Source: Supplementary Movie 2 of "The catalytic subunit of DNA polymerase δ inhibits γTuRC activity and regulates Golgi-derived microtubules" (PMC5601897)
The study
The authors work with human hTERT-RPE1 cells in culture. They change the level of PolD1, the catalytic subunit of DNA polymerase δ, and test whether this affects microtubules, the Golgi complex and cell migration.

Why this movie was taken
It is part of a wound-healing assay, in which a confluent cell layer is scratched and cells at the edge are followed. Here the cells were transfected with an siRNA against PolD1; Supplementary Movie 1 is the matching control-siRNA recording. Green is Venus-β-1,4-galactosyltransferase (Venus-GalTase), a transiently expressed Golgi marker, so only expressing cells show signal. The recorded cells were chosen from the first row facing the wound. Nuclei, cell outlines and the wound edge are not labelled, and the direction of the wound is not stated. Single panel, wide-field fluorescence, one frame every 5 min for about 8 h; the clock is h:min, from 00:00 to 07:55. Scale bar 10 µm.

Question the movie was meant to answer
How do the shape, arrangement and position of the Golgi behave over time after wounding in cells depleted of PolD1?

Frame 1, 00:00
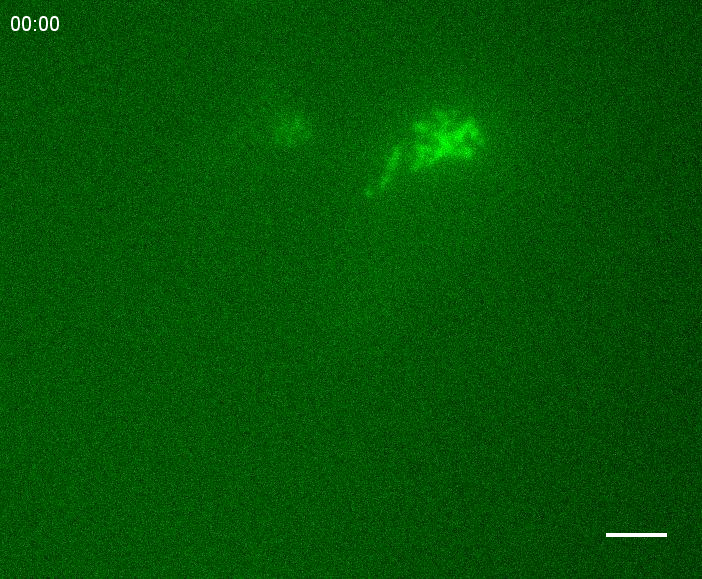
The Golgi of an RPE1 cell is a set of cisternal stacks joined sideways into a ribbon, where GalTase, a trans-Golgi enzyme, adds galactose to passing glycoproteins. In other work, dynein pulls Golgi membranes along microtubules toward the centrosome, while microtubules nucleated at the Golgi itself help link the stacks. After a scratch, edge cells usually turn centrosome and Golgi toward the wound, directing secretion to the advancing front. This experiment asks whether the ribbon keeps its form and repositions when PolD1, known mainly for DNA replication, is depleted.

At the start, the brightly expressing cell holds a largely coherent Golgi: Venus-GalTase marks a branched, interwoven cluster about 12 µm across, as expected of a ribbon gathered in one region. The cell also has a separate-looking rod about 7 µm long, ending near a small spot. This could be a ribbon arm joined by thin or out-of-focus membrane, or a detached element. A second, dim patch about 25 µm away is probably a neighbour's Golgi, expressing weakly or lying out of focus.

A very faint haze, probably the cell body, tapers about 35 µm from the Golgi on the rod's side but reaches only 12-15 µm on the opposite side. The Golgi therefore seems to sit toward one end of an elongated cell. With neither nucleus nor wound direction visible, Golgi polarity still cannot be judged, and one frame cannot tie this shape to PolD1 loss.

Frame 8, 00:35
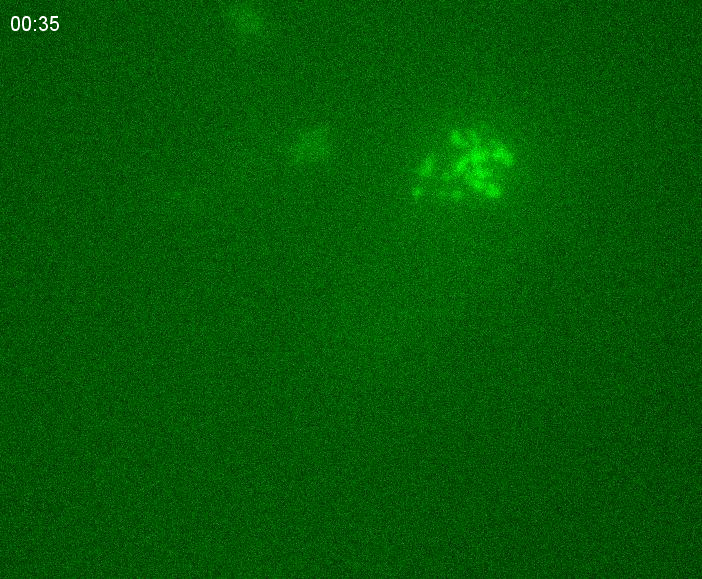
The Golgi ribbon is loosening into shorter elements that stay gathered together. The outlying rod divides first: by 00:05 a gap separates a thicker piece from a smaller one, and both shift closer to the main mass while the spot beyond them fades. By 00:20 the interwoven cluster has opened too, and at 00:35 Venus-GalTase marks stubby elements with gaps between them around a brighter core. Links between stacks are probably thinning or breaking, perhaps because fewer Golgi-derived microtubules hold them, while dynein still draws membranes inward. Ribbon unlinking in G2 or a tilt out of focus could look similar, and without the control this cannot be assigned to PolD1 loss.

The Golgi also moves about 6 µm, but the neighbour's patch moves roughly 4 µm the same way, so much of this is sheet movement or stage drift, not repositioning within the cell.

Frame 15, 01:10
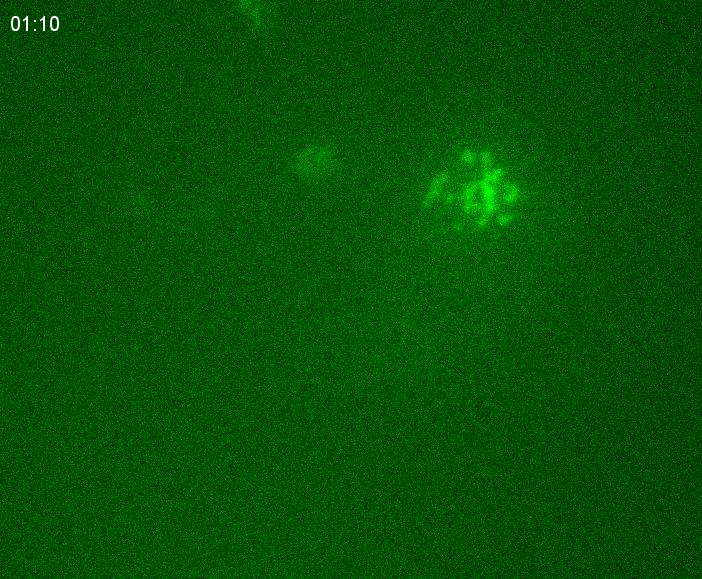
The Golgi elements are rearranging and partly reconnecting, not simply breaking up further. The two outlying pieces stay separate through 00:50, but by 01:00 Venus-GalTase marks a single rod about 4-5 µm long in their place, and it persists to 01:10. In the core, stubby elements draw into a brighter bar and then a small loop with side branches, while several peripheral elements remain detached. Stacks are probably being moved along microtubules and their rims tethered or fused again, so linking and unlinking coexist. Rotation or sharper focus could also make separate pieces look joined. The earlier division of the rod may therefore have been reversible, or a bridge too thin to see.

The Golgi travels another 4-5 µm, while the neighbour's patch moves about half as far the same way and a third dim patch moves the opposite way. Uniform stage drift cannot explain this, so the cells or their Golgi are moving individually; polarity remains unreadable.

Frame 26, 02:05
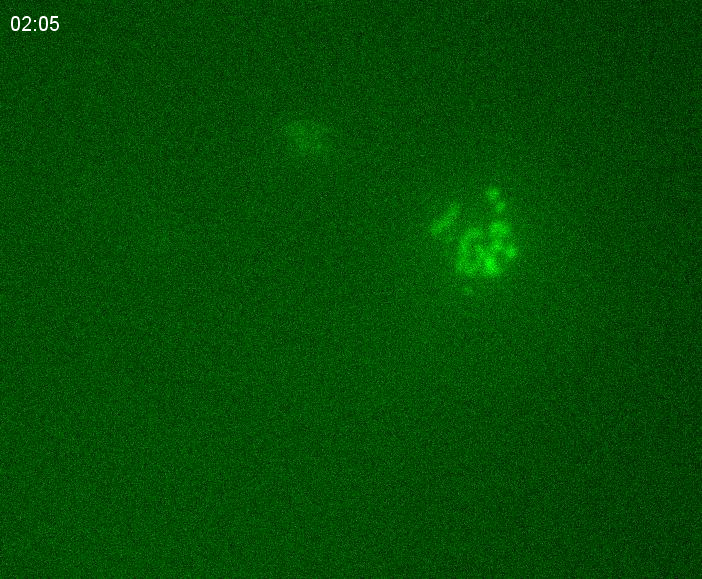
The Golgi is pulling its core elements closer together while some stacks stay outside. By 01:40 to 01:55 Venus-GalTase marks a dense, looped core where separate stubs had been. At 02:05 its gaps reopen around a curved arm, so the links look loose or short-lived. Dynein probably gathers stacks along microtubules while tethers join their rims, which argues against simple progressive scattering. Two small elements on one side and the outlying rod still do not merge with the core, as if lateral linking were incomplete.

The rod resolves into two spots from 01:25 to 01:35 yet is whole again by 01:40. That favours a thin or defocused bridge over true fission, and weakens my reading of its earlier division as a real break.

The Golgi travels about 9 µm, nearly all before 01:55, while the neighbour's patch ends about 4 µm the opposite way. The faint haze of the cell body shortens and rounds up meanwhile: its tapered far edge, toward which the Golgi moves, stays put while its rear edge advances about 6 µm. The Golgi thus ends nearer the middle of the cell. Probably the rear retracts and carries the Golgi with it, and a smaller part of the travel is repositioning within the cell.

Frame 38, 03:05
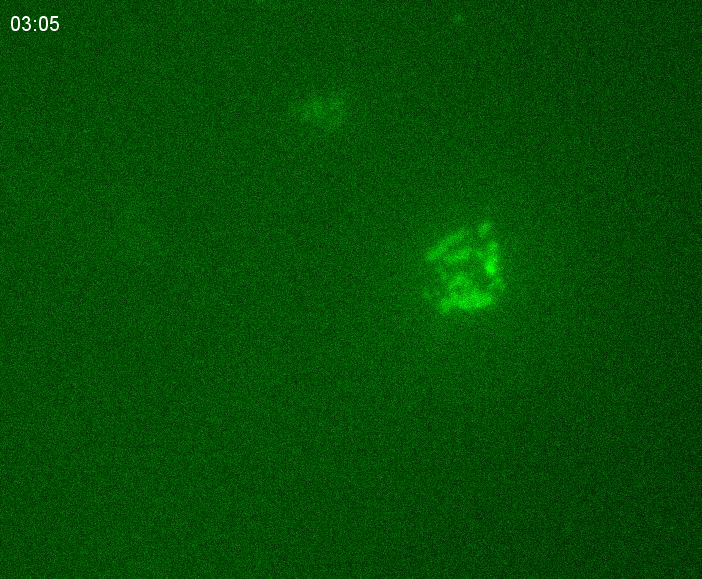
The Golgi is redistributing its stacks within a compact territory rather than closing into one ribbon or scattering. As the dense core opens, outlying elements draw closer, and by 02:35 Venus-GalTase marks short bars and one curved strand around dark gaps, a pattern that largely persists to 03:05. The whole set stays about 12-14 µm across. Dynein probably still confines the stacks near the centrosome while lateral links remain weak, as might follow from fewer Golgi-derived microtubules, though a flattening or tilting Golgi could look similar. Transient unlinking is also a normal step when migrating cells relocate their Golgi (PMC6713163), so weak links need not be a defect.

The links keep changing. The outlying rod separates into two pieces at 02:15, then reads as a strand of about 7 µm by 02:45. One of the two small side elements appears to join a longer strand, so my earlier view that both stayed unlinked no longer holds.

The Golgi moves about 5-6 µm, nearly all before 02:35, then pauses near the middle of the cell-body haze, which is now almost round. The neighbour's patch moves the opposite way. This again excludes uniform stage drift, but cannot show polarization toward the wound.

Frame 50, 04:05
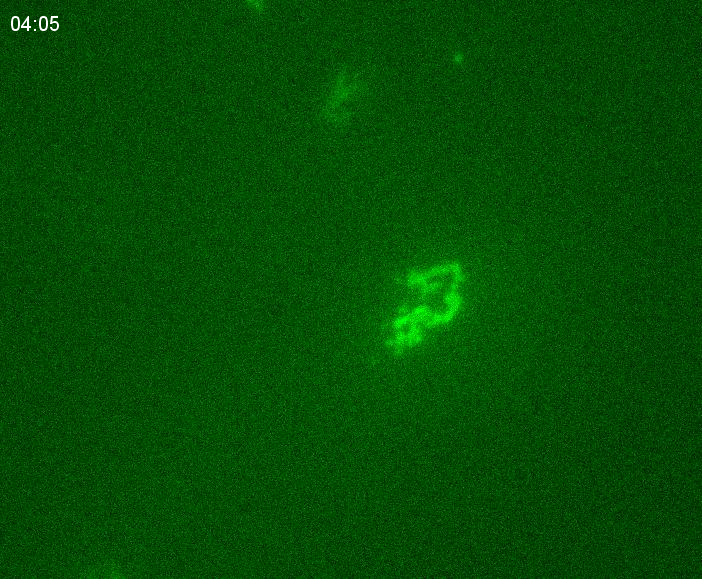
The Golgi is relinking its stacks into a ribbon-like strand and lengthening as it travels. Until 03:25 Venus-GalTase still marks short bars, even more clearly separated than before. From 03:35 the bars lengthen and meet, and by 04:05 most form a winding strand around an open loop, with a knotted cluster at the leading end. Rims are probably being tethered and fused as microtubule motors bring stacks together, so this cell can still build long connections despite siRNA against PolD1. This tempers my earlier reading of persistently weak links. The neighbour's haze also resolves into strands late on, so sharper focus may account for some of the apparent joining.

The Golgi moves about 9 µm, faster after 03:45. It lengthens from about 15 to 18 µm and narrows along its direction of travel, while the neighbour's patch shifts about 4 µm nearly the opposite way. Traction along microtubules or elongation of a migrating cell could stretch it like this; neither shows that it faces the wound.

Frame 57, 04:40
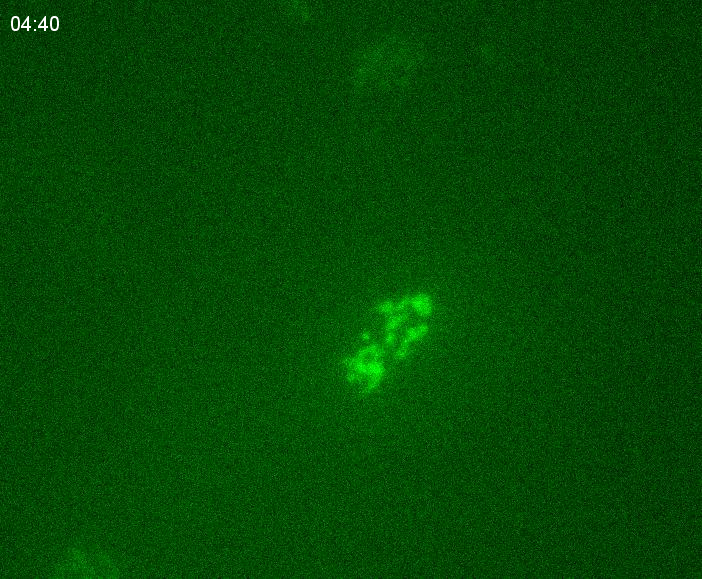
The Golgi is losing the continuous strand it had just built, and its stacks re-sort into a leading knot and a looser trailing group. By 04:10 to 04:15 Venus-GalTase shows a gap in the arm beside the open loop, and by 04:20 much of the strand is beaded. The trailing elements partly rejoin into a loop at 04:30, but by 04:40 they read as short bars, separated from the leading knot by a narrow gap with a small isolated element nearby. The relinking therefore lasted well under an hour. Links probably form but are poorly stabilised, which partly restores my earlier reading of weak connections. The neighbour's strands blur into haze, so a focus shift may hide thin bridges here too.

The Golgi keeps travelling steadily knot-first, by nearly half its length, and stays elongated while the neighbour's Golgi moves the opposite way. Motors or whole-cell migration could carry the stacks together even with loose lateral links; wound-facing polarity remains unreadable.

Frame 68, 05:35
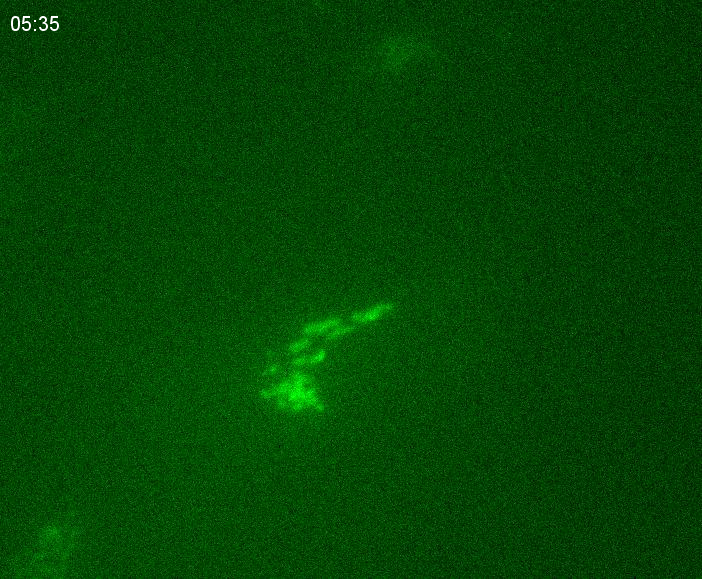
The Golgi is being drawn out into a dense leading knot and a trailing file of separated stacks. Until 05:00 Venus-GalTase marks short elements bridging much of the gap between the two groups; by 05:10 the gap reopens and the trailing stacks align into roughly parallel strands, which divide into a bent row of rods by 05:35. The knot travels about twice as far as the rear tip, lengthening the whole Golgi from about 19 to 25 µm. The faint haze of the cell body stretches along the same line into a spindle about 50 µm long by 05:15 to 05:35, so elongation of the cell probably accounts for much of this shape. Within it, the knot may sit near the centrosome while trailing stacks lie along microtubules and lag because lateral links transmit little pull. Membranes bending around the unseen nucleus could add the curve.

The knot stays packed, and a small element ahead of it disappears by 05:25, either absorbed or lost from focus. Clustering therefore persists where linking fails, supporting poorly stabilised connections over general dispersal. Travel quickens sharply from 05:25, to roughly 25 µm/h. The neighbour's Golgi still drifts the opposite way; neither wound-facing polarity nor a PolD1 effect can be read from this cell alone.

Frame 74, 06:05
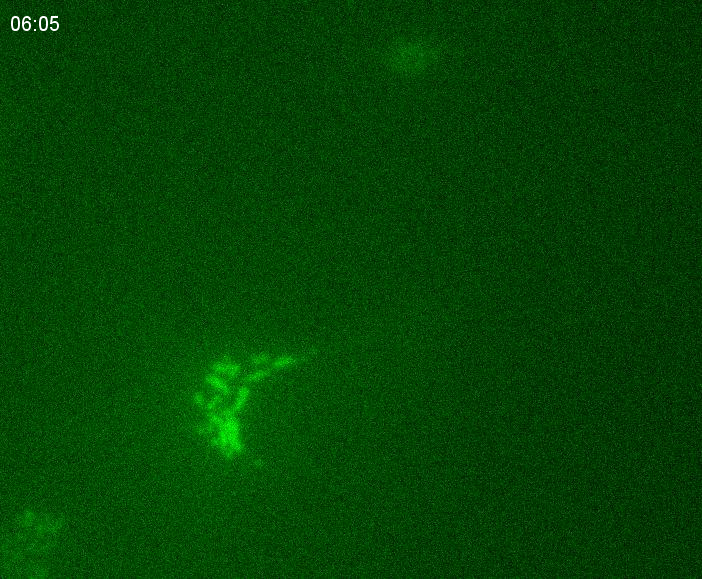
The Golgi is making its fastest run so far, about 15 µm in half an hour, while drawing its trailing stacks toward the leading knot and staying divided into short elements. The knot advances by about half the Golgi's length and the rear tip somewhat farther, so the file shortens. That corrects my suggestion that weak links leave the rear behind: stacks with visible gaps between them still catch up, probably because the elongated cell contracts its rear, with dynein gathering stacks individually. The faint haze of the cell body supports rear retraction, since its trailing edge advances with the Golgi. Its front edge advances less, so by 05:55 the Golgi lies nearer the front of the cell body.

The boundary between the two groups also dissolves. From 05:45 the knot loosens, and by 05:55 Venus-GalTase marks stubby pieces spread through the former gap. By 06:05 the knot is narrow and dense again, with a longer rod beside it on the arc's concave side, probably shorter pieces aligning or joining. A small element beyond the knot on the concave side fades, as does the tip of the tail. Local linking and gathering therefore continue without restoring a ribbon. The arc could wrap an unseen nucleus, but wound-facing polarity is still unreadable.

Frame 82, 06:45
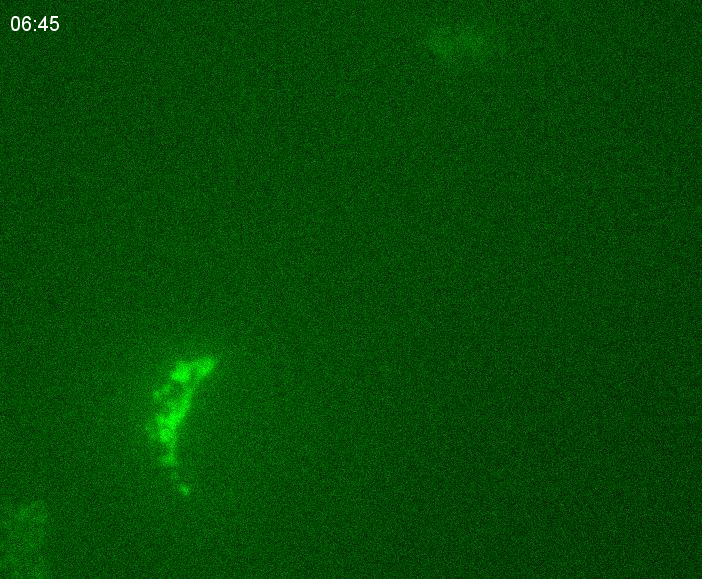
The Golgi is relinking into a compact crescent. By 06:10 the rod on its concave side joins the tail, and Venus-GalTase marks this edge as a nearly continuous strand through 06:45, while stubby elements on the convex side draw against it. The thin tail shortens into the body by 06:40. Motors probably gather the stacks as tethers join their rims, so siRNA against PolD1 has not abolished ribbon-like linking here, though a narrowing or tilting Golgi could overlay separate pieces.

The former leading knot does the opposite: it thins into a neck by 06:20, and by 06:45 a small element sits almost detached beyond it. The densest membrane is now in the body, which weakens my suggestion that the knot marked the centrosome.

The Golgi now travels largely sideways, convex side first, by somewhat under half its length, while the upper neighbour's patch moves away. The faint haze of the cell body fills the concave side and reaches somewhat farther behind the Golgi than ahead of it, about 20 against 16 µm. The Golgi thus appears to lead the bulk of the cell, and the smooth concavity could fit against a nucleus trailing behind. The nucleus itself and the wound remain unseen, so wound-facing polarity is still a guess.

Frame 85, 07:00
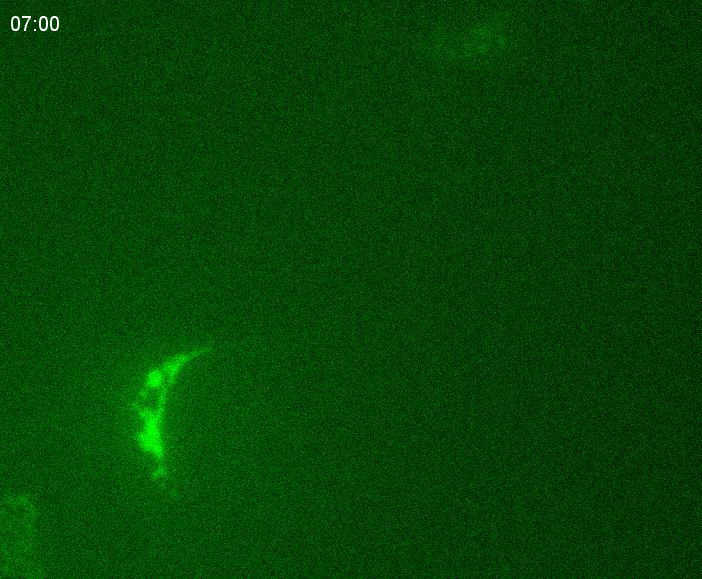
The Golgi is bending into a sharper crescent, drawn out along its concave side while much of its membrane gathers into a dense mass farther down. The middle advances steadily, convex side first, by about a sixth of the Golgi's length, but both ends lag. The tail that had shortened by 06:40 is pulled out again, tapering into a fine horn by 06:55. Venus-GalTase marks a thin strand that looks beaded at 06:50 but joins horn to body by 06:55 and still does at 07:00, so at least this link probably bears stretching. A round element and stubs on the convex side still surround an open gap, so linking remains uneven.

Lagging ends and a smooth inner edge strengthen the guess that the membrane is pressed around a nucleus, though microtubule traction could also draw out the horn. The element beyond the opposite end fades, probably from lost focus or dispersal rather than absorption, since it does not visibly join the body. Polarity remains unreadable.

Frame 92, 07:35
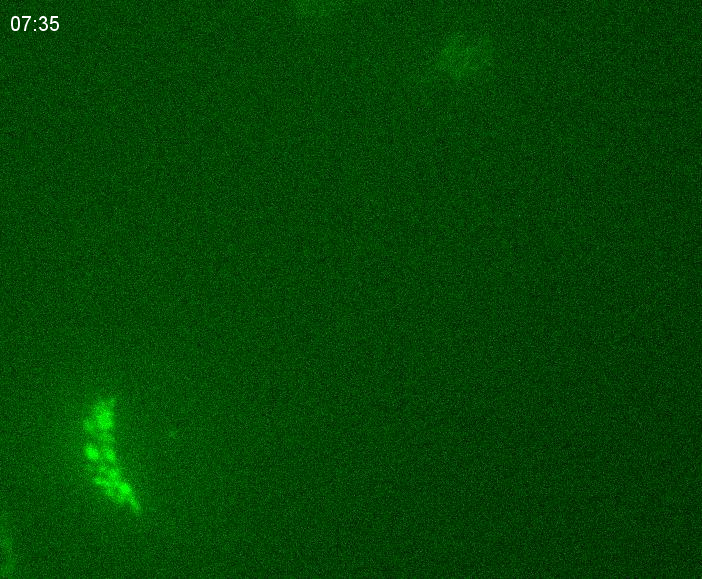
The Golgi is pulling in its stretched horn and dividing again into short stacks, while staying one compact band. By 07:05 the horn's fine tip is reduced to a separate speck, and by 07:10 the rest has shortened and thickened. From 07:20 Venus-GalTase resolves the former dense mass and inner strand into stubs around small gaps, two uneven rows by 07:35, while the opposite end tapers. The link I thought withstood stretching therefore lasted only minutes. Tension probably thinned it until it broke, and dynein then gathered the pieces. A slight tilt could expose gaps hidden before.

A speck on the concave side, probably the same horn tip, keeps pace with the Golgi, suggesting that it stays in the same cell, perhaps over or beside the nucleus.

The Golgi advances about half its length, and the neighbours' patches now shift roughly the same way but less far. Shared sheet movement or drift may thus contribute; wound-facing polarity remains unreadable.

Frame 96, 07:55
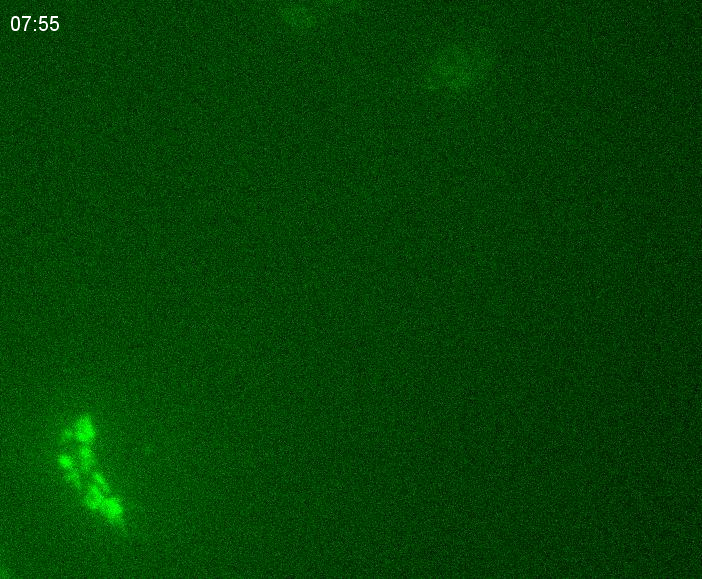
The Golgi ends the recording as one compact crescent whose stacks are again largely unlinked. At 07:40 Venus-GalTase still marks a fairly dense lower half, but from 07:45 a gap opens lengthwise, and by 07:55 two rows of short elements flank it. The tapered lower tip draws in to a rounded mass by 07:50. Dynein probably keeps gathering the stacks while their lateral links fail, though a slight tilt could also separate the rows.

The Golgi advances about a fifth of its length. The concave-side speck keeps its spacing and lies within the faint cell-body haze there, strengthening the view that it belongs to the same cell. The haze still lies mainly on this trailing side, so the Golgi leads the bulk of the cell as it moves. The upper neighbours' patches also shift partly the same way, so sheet movement or drift may contribute.

Over eight hours this Golgi travels about 80 µm and stays clustered, while ribbon-like strands form and come apart within minutes to an hour. That fits unstable linking after PolD1 depletion. It also resembles the dispersed intermediate that Golgi membranes pass through while reorienting in migrating cells (PMC12058119), here prolonged or repeated. One cell cannot decide between them, and wound-facing polarity was never readable.

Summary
The Golgi ribbon depends on two processes: dynein gathers stacks along microtubules, while tethers and Golgi-derived microtubules help join them. In this cell, gathering held but joining was unstable. At 00:00 Venus-GalTase marked a mostly coherent, branched cluster; by 00:35 it had loosened into stubs. A dense, looped core formed around 01:40-01:55 and reopened. A winding strand built up from 03:35 to 04:05 broke into short bars by 04:40. The Golgi stretched into a knot and trailing file by 05:35, partly relinked as a crescent by 06:45, and ended at 07:55 as two rows of short elements. The stacks never dispersed through the cell.

The Golgi shifted about 79 µm net. It turned until a pause at about 02:35-03:05, then kept a roughly steady heading. A faint haze, probably the cell body, moved with it, so the whole cell migrated; the neighbour's Golgi mostly moved the opposite way, so drift cannot explain the distance. The haze also gives a rough cell shape: elongated at first with the Golgi near one end, nearly round around a central Golgi by 02:45, a spindle along the line of travel by 05:35, and finally lying mainly behind a leading crescent.

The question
The movie answers partly. For shape and arrangement, this PolD1-siRNA cell keeps a clustered Golgi whose links come and go. The control cell of Movie 1 differs mostly in degree and duration. Its Golgi is a compact mass 8-11 µm long for most of five hours, opens once to about 15 µm and two lobes around 03:00-03:40, and closes again by about 04:20. This Golgi is 14-25 µm long and never closes into such a mass. Transient unlinking is thus normal here, as in other migrating cells (PMC6713163, PMC12058119), and the difference is that compaction is not regained. That is one cell against one, with unmatched expression and recording length.

For position, the Golgi went from one end of the cell, through its middle, to ahead of most of the cell-body haze. It can therefore still reposition, though slowly and while unlinked. Whether it faces the wound is not answered, because wound and nucleus are unseen.

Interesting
First, migration continues, and even speeds up, with a poorly linked Golgi: about 7 µm/h net before 04:40, a burst near 30 µm/h from 05:25 to 06:05, then about 14 µm/h. The control Golgi covered about 6 µm/h over its five hours. So an intact ribbon is not needed for a cell to move, but this cell may be unusual. In the wound movies the PolD1-siRNA gap closed about a quarter more slowly over 20 h than the control gap, with one field each, and in other RPE1 cells a compact Golgi goes with faster migration (PMC7290758). Tracking nucleus, outline and Golgi in many cells would tell speed from direction.

Second, the burst comes as the spindle-shaped cell pulls in its rear, and the Golgi then turns from lengthwise to a crescent travelling convex side first. It may be bending around a nucleus behind it. Confidence is moderate for the Golgi leading the cell body and low for the nucleus; nuclear and centrosome labels would decide.

Third, stacks repeatedly join and separate while staying clustered, suggesting that gathering and linking are separable. Cause remains open. Fewer Golgi-derived microtubules would fit, but so would a cell-cycle effect: RPE1 Golgi normally spreads along the nuclear envelope in S and G2 (PMC7290758), and knockdown of POLD1 shifted HEK293 cells slightly into G1 and G2/M (PMC4471906). A cell-cycle reporter, microtubule regrowth at the Golgi after nocodazole washout, and rescue with siRNA-resistant PolD1 would separate these; photobleaching part of the Golgi would test membrane continuity.

